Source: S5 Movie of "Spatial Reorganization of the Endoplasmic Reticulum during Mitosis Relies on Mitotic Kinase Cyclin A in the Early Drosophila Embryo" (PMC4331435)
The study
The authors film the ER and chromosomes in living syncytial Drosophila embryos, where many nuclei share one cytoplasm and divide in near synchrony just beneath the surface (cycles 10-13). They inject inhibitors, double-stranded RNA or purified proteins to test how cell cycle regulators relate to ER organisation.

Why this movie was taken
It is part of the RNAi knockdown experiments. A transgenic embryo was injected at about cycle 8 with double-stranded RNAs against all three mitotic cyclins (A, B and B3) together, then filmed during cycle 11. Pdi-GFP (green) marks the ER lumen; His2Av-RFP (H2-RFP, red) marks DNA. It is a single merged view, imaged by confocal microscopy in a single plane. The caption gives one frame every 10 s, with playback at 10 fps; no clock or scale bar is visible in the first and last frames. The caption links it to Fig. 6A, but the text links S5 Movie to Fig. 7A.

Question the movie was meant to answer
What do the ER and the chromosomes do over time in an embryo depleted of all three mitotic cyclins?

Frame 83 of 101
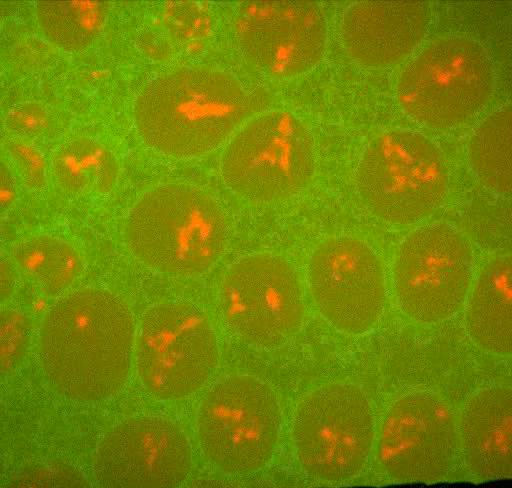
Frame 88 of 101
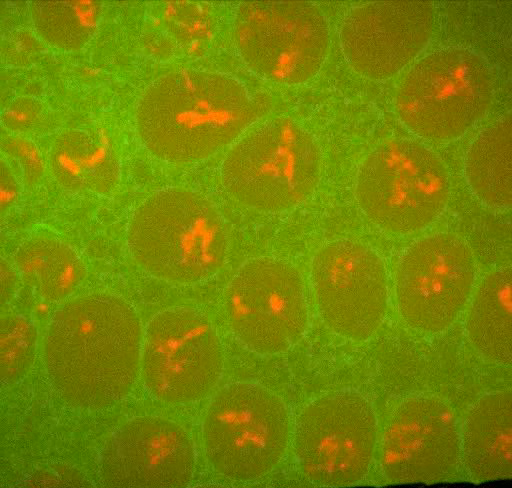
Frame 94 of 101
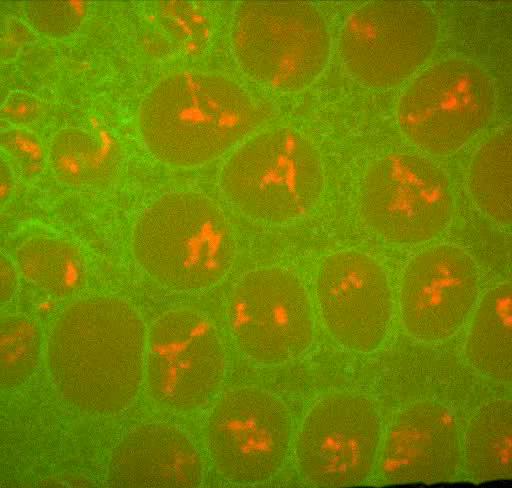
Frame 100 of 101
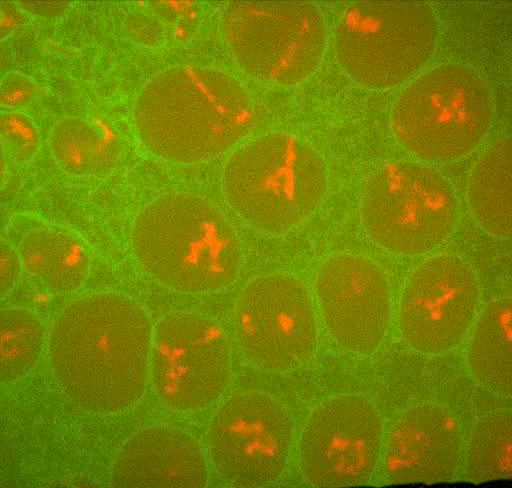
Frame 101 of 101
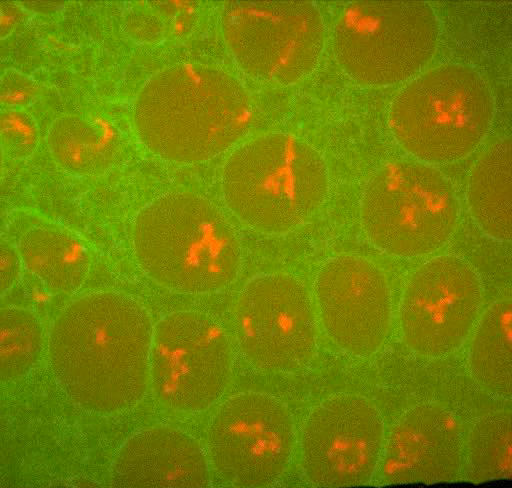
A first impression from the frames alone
The small-nucleus territory reverses its drift while adjacent large nuclei keep moving toward the edge. Seen: until about frame 81 all nuclei drift toward the embryo edge. By about frames 86-88 the horseshoe nucleus, the small nuclei beside it and a free H2-RFP speck turn and move back, by roughly half the diameter of a small nucleus by frame 101. The hooked nucleus and the large one-spot nucleus continue slightly toward the edge. The gap between the horseshoe nucleus and the small indented nucleus below it widens. The notes say only that the drift nearly stopped. Stage movement would not move neighbours in opposite directions. Inference: the shared cytoplasm may split into mechanically separate domains, for example through local recoil, a return flow or aster-driven transport, without a visible mitotic cycle. All displacements are by-eye estimates from contact sheets.

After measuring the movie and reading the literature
Small nuclei turn back while large ones continue
In one fly embryo whose nuclei cannot divide, a patch of small nuclei and the cytoplasm around it stops drifting toward the embryo's edge and moves back while the large nuclei beside it continue or merely slow, and this one movie cannot show whether that is a single graded flow or two sheared domains.

What cannot be tested comes first: there is one embryo, one optical plane, and no marker of the cytoskeleton. The cause of the motion, its depth and how general it is are all open.

The motion itself is clear. With all three mitotic cyclins depleted, the nuclei are arrested in interphase but drift toward the embryo's visible edge for most of the movie. Near the end the patch of small nuclei at upper left turns back. Between frames 83 and 101, all 3 small nuclei and both histone specks whose tracks passed a forward-backward check ended farther from the edge; none of 12 large nuclei did, although 2 of the 12 had begun to turn. Five other tracks failed the check and are not counted. The edge does not move, so a stage shift cannot send neighbours in opposite directions. The ER shows the same in the green channel alone, and a synthetic shift was recovered correctly.

What kind of motion is it? ER speeds grade across the field, and the turn is reached about frame 83 at far left, frame 93 at x=200, frame 96 at x=240, and not by frame 99 from x=280 on. Two rigid blocks fit worse than a smooth field in 6 of 6 tests. But when each block may also shear, two blocks predict slightly better than the smooth field in 4 of 6 and worse in the final window in both channel choices; part of that edge comes from choosing the cut line on the same score. A single graded flow that is reversing remains the simplest account, at about 55%; the first reader's domains are reduced to a sheared form but not excluded. Small size and upper-left position go together here, so I cannot say which matters.

A depth change also contributes. The upper left sharpens late in the movie and the indented nucleus nearly doubles in section, so that region may be rising into the plane or swelling.

Uneven motion occurs in three of the four other movies, including wild type and the drug-arrested S3, but the score has no calibrated noise floor and none showed this drift and return.

The source paper does not discuss the motion. Fig. 7A shows the drift incidentally, and stops near frame 91 with the small nuclei outside the crop; Fig. 6, named in the caption, shows other knockdowns. PMC7608951 reports chaotic cytoplasmic movements in embryos arrested by cyclin dsRNA in cycle 12. What remains new is modest: a measured regional reversal in a single cycle-11 embryo.

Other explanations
1. Two domains, each sheared, with a boundary (first reader's idea): about 22%. For: 4 of 6 windows and the clean 3/3 versus 0/12 split. Against: the last, strongest window favours a smooth cubic in both channel choices; the left-to-right turn times are graded. Two RIGID domains are rejected, 6 of 6.
2. Out-of-plane rise, tilt or swelling of the small-nucleus region: about 15% as main cause, probably a contributor. For: upper-left sharpness 5.6 to 11.7 from f77 to f101; indented nucleus section 1031 to 1849 px. Against: in-plane shift of specks and ER texture with a gradient continuing across large nuclei.
3. Stage drift or rigid roll alone: <3%. Fixed edge and opposite motions.
4. Mitotic-wave displacement: <5%. No mitotic ER or anaphase seen in frames 60-101.
5. Tracking or codec artefact: <2%. Segmentation, templates, green-only PIV and kymographs agree; jumps every 15 frames do not match the turn.

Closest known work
NEAREST: PMC7608951 (opened). Embryos arrested in cycle 12 by cyclin dsRNA show "anomalous chaotic cytoplasmic movements and disruption of the cortical nuclear arrangement" around the expected time of cellularisation; centrosomes still replicate, and adding Fruhstart keeps the cortex organised. Same: perturbation, arrest, abnormal cytoplasmic motion. What is left as new: a measured regional reversal, in one cycle-11 embryo.
PMC3813724 (opened): collective nuclear displacements after metaphase and anaphase wavefronts, with slow relaxation; differs by needing mitosis.
PMC10645513 (opened): cortex-driven flows with opposing bulk motion in cycles 4-6; differs by stage and normal cycling.
PMC9259616 (search abstract only): flows coupled to synchronous divisions. McCleland & O'Farrell on cyclin RNAi is cited in PMC4331435 and PMC7608951; not opened.

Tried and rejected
Rejected: stage movement; two rigid domains (6/6 windows). Withdrawn: "position, not size" and "smooth flow, not domains" (a check shows 0/12 large nuclei reversing net and two sheared pieces winning 4/6 windows). The earlier two-domain test used only a rectangular corner and chose it on the rigid score, so it was too weak. Superseded: off-centre seeds, clipped PIV. Weak control: the 0.5 px/frame opposed-motion score has no calibrated noise floor and also fires in WT. Not runnable: z-position, replicate embryo, microtubule or myosin markers.

